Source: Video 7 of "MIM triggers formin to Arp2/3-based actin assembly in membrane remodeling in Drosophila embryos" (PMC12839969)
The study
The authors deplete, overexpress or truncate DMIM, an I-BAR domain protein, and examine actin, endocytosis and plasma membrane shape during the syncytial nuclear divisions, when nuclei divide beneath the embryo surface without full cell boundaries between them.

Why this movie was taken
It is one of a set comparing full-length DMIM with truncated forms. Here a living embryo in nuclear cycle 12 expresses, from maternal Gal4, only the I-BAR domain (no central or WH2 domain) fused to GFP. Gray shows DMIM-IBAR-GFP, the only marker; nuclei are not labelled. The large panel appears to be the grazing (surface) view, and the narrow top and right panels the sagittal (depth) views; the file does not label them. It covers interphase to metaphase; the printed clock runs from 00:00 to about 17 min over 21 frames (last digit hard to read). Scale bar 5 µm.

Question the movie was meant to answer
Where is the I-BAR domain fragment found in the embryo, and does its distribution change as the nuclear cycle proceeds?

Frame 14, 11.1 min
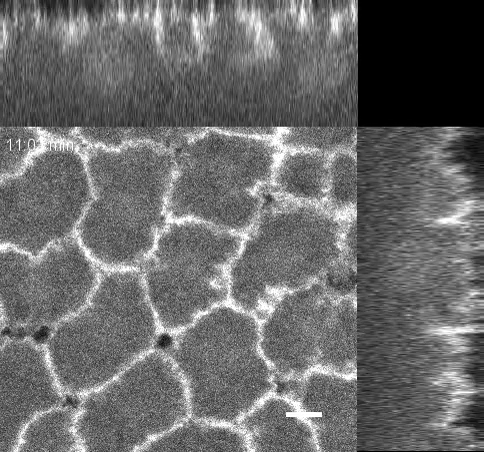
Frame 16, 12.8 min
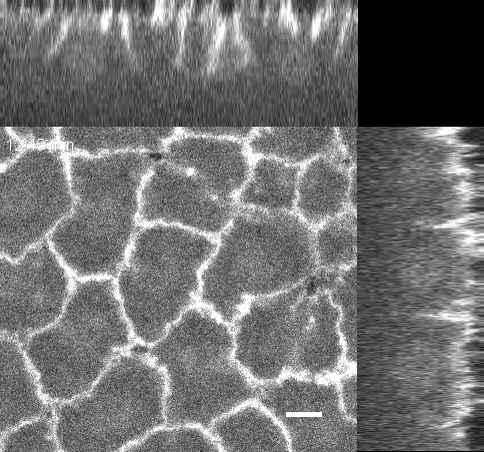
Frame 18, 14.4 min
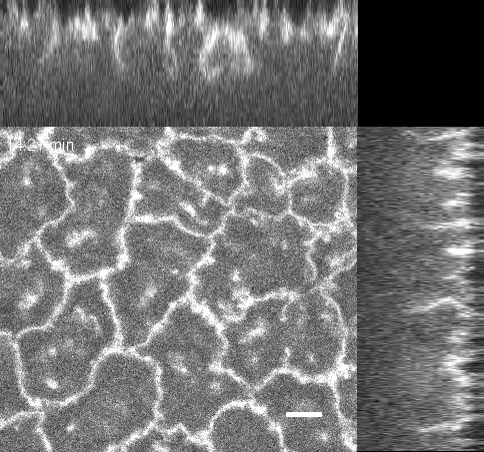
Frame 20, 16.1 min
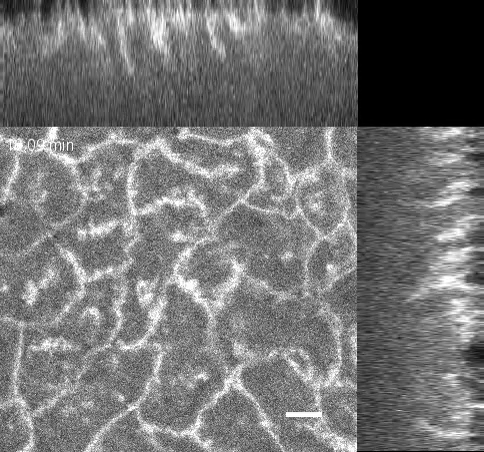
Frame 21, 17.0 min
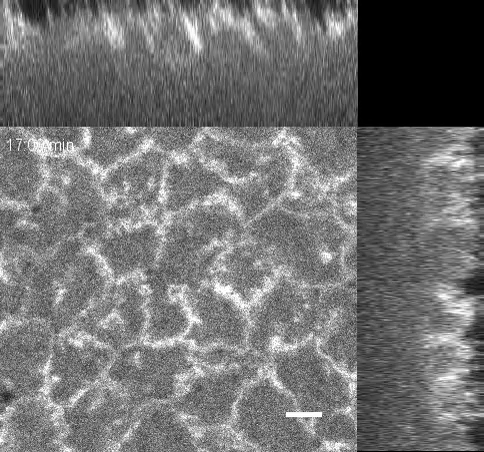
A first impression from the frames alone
The pool stays in the nuclear regions for about 6 min while furrows already shorten. Frames show nuclei losing exclusion between 10.2 and 11.1 min and none excluding the pool again by 17.0 min. Exclusion is also absent at 0.0-2.5 min, after the previous division. The notes cite about 3 min from envelope breakdown to reformation in cycles 10-12. The background calls the end of the movie metaphase, yet furrows shorten and break up by 16.1-17.0 min. Three readings remain: mitosis is prolonged, furrows begin to fail while nuclei are still in metaphase, or the barrier to this fragment recovers well after envelope reformation. The second would be a real phenotype of the fragment; the third would be a simple reporter lag.

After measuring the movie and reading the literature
Nuclear filling and furrow shortening fit normal mitosis
In this one fly embryo the I-BAR fragment fills the former nuclear areas for about six minutes while membrane furrows first persist and then shrink, a length and order that match published normal division, although no DNA marker was imaged to prove the stage.

In the syncytial fly embryo each nucleus loses its barrier to large proteins at mitosis, and the membrane furrows between spindles retract from anaphase. Does the I-BAR fragment stay in the nuclear regions abnormally long, or do furrows shorten too early? The decisive test, a DNA marker, is not in these files, and no opened movie measures exclusion without extra MIM, so the stage assignments below are inferences.

The observation is real in this embryo. Ten of ten tracked nuclei lost exclusion: the mean ratio rose from 0.62 at 10.2 min to 0.97 at 11.1 min and stayed near 1. A second tracker agrees in the mean, though its lowest single values late on were 0.78-0.83, which I could not assign to gaps or nuclei. Depth views show dark nuclei becoming faint bright blobs and none clearly returning. One correction matters: the clear furrow fall comes only at 15-17 min. One of three measures shows deepening before that, to a maximum at 14.5 min; the other two are flat.

The sequence is not confined to the fragment. In Video 3, with full-length DMIM and an independent tGPH marker, exclusion is lost by 6.8 min, furrows are deepest at 7.7-8.5 min and broken at 10.2 min, with mean exclusion still absent. Mean exclusion also fails to return in Videos 4 and 6: three of three movies. Control tGPH in Video 1 shows the same furrow peak and break-up.

Two premises fed the suspicion. One was that breakdown to reformation takes about 3 min; the nearest known paper gives 5-6 min from breakdown to telophase in cycle 12 (PMC3080273). The other was the caption's 'metaphase'. In wild type, retraction starts at anaphase (PMC5786337), so anaphase near 14.5 min and telophase at 16-17 min is the likeliest reading. Figure 3I shows the loss of exclusion and stops with furrows intact, so it does not cover the late frames.

Against this, exclusion loss to break-up took about 5.5 min here, about 5.1 by eye in Video 6 and about 3.8 in Video 3. That is one embryo each, with unknown temperature and a longer interphase here too. A short barrier lag is also possible, since exclusion becomes clear only 3-5 min into the movie and nuclear import is known to be delayed. Neither is shown. The best-supported view is ordinary mitosis and exit; what remains is a caution that the last frames of Video 7 probably lie beyond metaphase.

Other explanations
1. Reporter or barrier lag after envelope reformation (about 10% as the main cause; a short added lag is quite possible). For: at movie start furrows are already fragmentary 3-4 min before exclusion is clear; nls-GFP accumulation is delayed in these nuclei (PMC4967450). Against: v3 regains exclusion by 0.9-1.7 min of its movie (ratio 0.80, 0.63), though its starting phase is unknown. Published mitotic time covers most of the 6 min.
2. Fragment prolongs mitosis (about 5%). For: the longest loss-to-break-up interval is here (about 5.5 min); v6 about 5.1 by eye; full-length v3 about 3.8. Against: within published 5-6 min; interphase also longer; one embryo each, live-imaging temperature not found.
3. Furrows fail while nuclei remain in metaphase (about 3%). Against: the fall comes late, and control v1 and v3 tGPH show the same break-up; new bright patches within caps at 14.4-16.1 min resemble those in control tGPH at 9.6-12 min (by eye). Not excluded without a DNA marker.
4. Focus artefact for loss of exclusion (below 3%): depth views agree.

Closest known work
NEAREST: PMC3080273 (opened): its table gives cycle-12 syncytial embryos 5-6 min (about 350 s) from envelope breakdown to telophase, citing earlier work. Same interval; spindles, no MIM.
PMC5786337 (opened): wild-type furrows aligned with histone; ingression ends and retraction starts at anaphase; new ingression begins before full retraction. Same order; no MIM and no exclusion reporter.
PMC4359736 (opened): states furrow regression in anaphase with actin returning to caps; studies dynamin.
PMC4967450 (opened): interphase nuclei exclude 155 kDa and admit 10-25 kDa dextran; a fenestrated envelope persists through mitosis; nls-GFP accumulation is delayed. Explains exclusion in general; no I-BAR protein.
PMC5374399 (opened): no useful duration passage returned.
LEFT AS NEW: only that this I-BAR-GFP fragment shows the expected sequence in one embryo, and that the last frames of Video 7 probably lie beyond its caption's metaphase.

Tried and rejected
- Focal artefact: rejected with depth views.
- Premature furrow failure: judged unlikely from the order in v1 and v3 tGPH; no DNA test possible.
- My first statement that furrows 'keep deepening for about 4 min' after loss: narrowed, because only 1 of 3 measures shows it.
- Furrow-depth measure in v4, v5, v6: gaps and erratic values, not used. In v6 the surface network does not record break-up (0.109 to 0.098), so that timing is by eye.
- Column depth: noisy; direction only.
- Spindle or anaphase shape in smoothed surface views: inconclusive.
- Joining movie end to start to time barrier recovery: rejected, different cycles and unknown phase.
- Ratios of mitotic to interphase time used to argue for a slow embryo: rough, from eye-read frame times; support only.

